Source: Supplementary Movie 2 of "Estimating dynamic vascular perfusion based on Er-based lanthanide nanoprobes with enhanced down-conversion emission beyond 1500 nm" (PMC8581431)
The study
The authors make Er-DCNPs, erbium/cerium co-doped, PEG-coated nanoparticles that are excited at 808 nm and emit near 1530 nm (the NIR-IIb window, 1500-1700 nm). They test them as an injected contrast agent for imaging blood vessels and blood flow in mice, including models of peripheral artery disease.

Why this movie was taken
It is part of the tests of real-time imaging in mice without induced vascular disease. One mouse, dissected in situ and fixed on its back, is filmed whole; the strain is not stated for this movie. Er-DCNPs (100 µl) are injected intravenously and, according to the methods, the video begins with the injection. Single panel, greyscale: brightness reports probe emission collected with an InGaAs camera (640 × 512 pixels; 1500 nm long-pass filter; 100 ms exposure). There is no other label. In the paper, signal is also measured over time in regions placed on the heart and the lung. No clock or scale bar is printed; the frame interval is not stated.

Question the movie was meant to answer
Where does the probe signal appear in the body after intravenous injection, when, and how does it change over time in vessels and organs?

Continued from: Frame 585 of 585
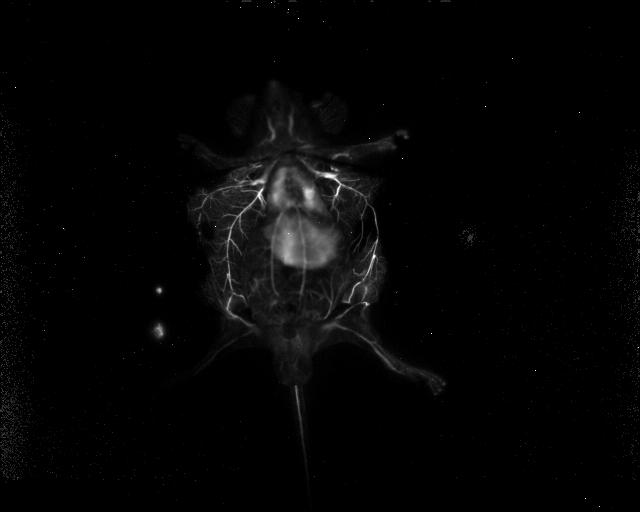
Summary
The mouse's heart pumps blood through lungs and body in series, and Er-DCNPs trace that loop. Times are frame numbers because the frame interval is unknown. No probe was detectable through frame 7. By frame 11 it lit the tail vein and the chest, probably lung capillaries. By frame 15 it had reached arteries near the armpits, and by frame 23 the groins, so the left heart was probably delivering it. One lung peaked near frames 16–18, dipped, and refilled by frame 53, probably by recirculation, as limb and abdominal-wall arteries filled outward. Between frames 53 and 235, arterial tips dimmed, haze spread through the skin and probable veins filled. The liver began filling before frame 111, rose fastest near frame 117, levelled off from about 210 to 309, then crept up some 17% by frame 585. Skin drainage routes lengthened, joining on one flank by about frame 383 and at the opposite armpit by 457. Breathing shows throughout, once every 3.4–4 frames, with one sigh-like deep breath at frame 429.

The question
The movie answers the question largely. The order of appearance is clear: tail vein and probable lungs (frames 8–11), upper-body arteries (12–15), groin vessels (20–23), diffuse abdominal signal (by 53), liver (half its plateau at 120), then late skin vessels, probably veins (161–531). Vessels, lungs and liver remain bright at frame 585; the tail vein dims after about frame 383. The heart is not answered: no chamber or beat is resolved. Seconds cannot be measured, but breathing gives a rough clock. If this mouse breathed at the 75–97 per minute reported under isoflurane (PMC4858227), a frame lasts about 0.15–0.24 s and the movie about 1.5–2.3 min. The three or four frames between lungs and armpit arteries would then be about 0.5–0.9 s, consistent with a mouse lung transit of 0.75 s (PMC7921594). The anaesthetic here is not stated, so this is an estimate. Arteries, veins and organs are identified by position and timing only. The movie cannot prove capture in the liver or show clearance. One mouse gives no measure of variation.

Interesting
First, skin and limbs fill unequally. One flank's route stays incomplete until about frame 457, and one hind limb lights to the toes by frame 161 while the other stays dimmer through frame 585. The slower flank lies on the same side as the brighter limb, so one-sided illumination cannot explain both. Local constriction, stretching or cooling of skin could; so could position or depth. Another whole-body movie from the paper also shows the hind limb on that side brighter, which hints at positioning for the limb. Repeating in warmed, repositioned mice with laser Doppler would test it, which matters for judging ischaemic limbs.

Second, the liver behaves in two phases. Lower-abdominal glow peaks around frames 100–115, a probable gut vein brightens, and the liver fills steeply, suggesting gut-to-liver transit through the portal vein. The later slow rise, while gut and limb signal stay flat or fall, could be macrophage capture. I am moderately confident of the first and unsure of the second, because some late-filling veins also brighten. Briefly occluding the portal vein should delay the first rise; macrophage depletion and liver histology would test the second.

Third, the chest centre brightens with the arteries, then stays flat from about frame 23 while the lungs beside it roughly double. Its signal therefore probably comes mainly from vessels of the chest wall, with the heart hidden by overlying tissue or water absorption. This is a guess. ECG-gated imaging, then imaging with the chest opened, would test it.

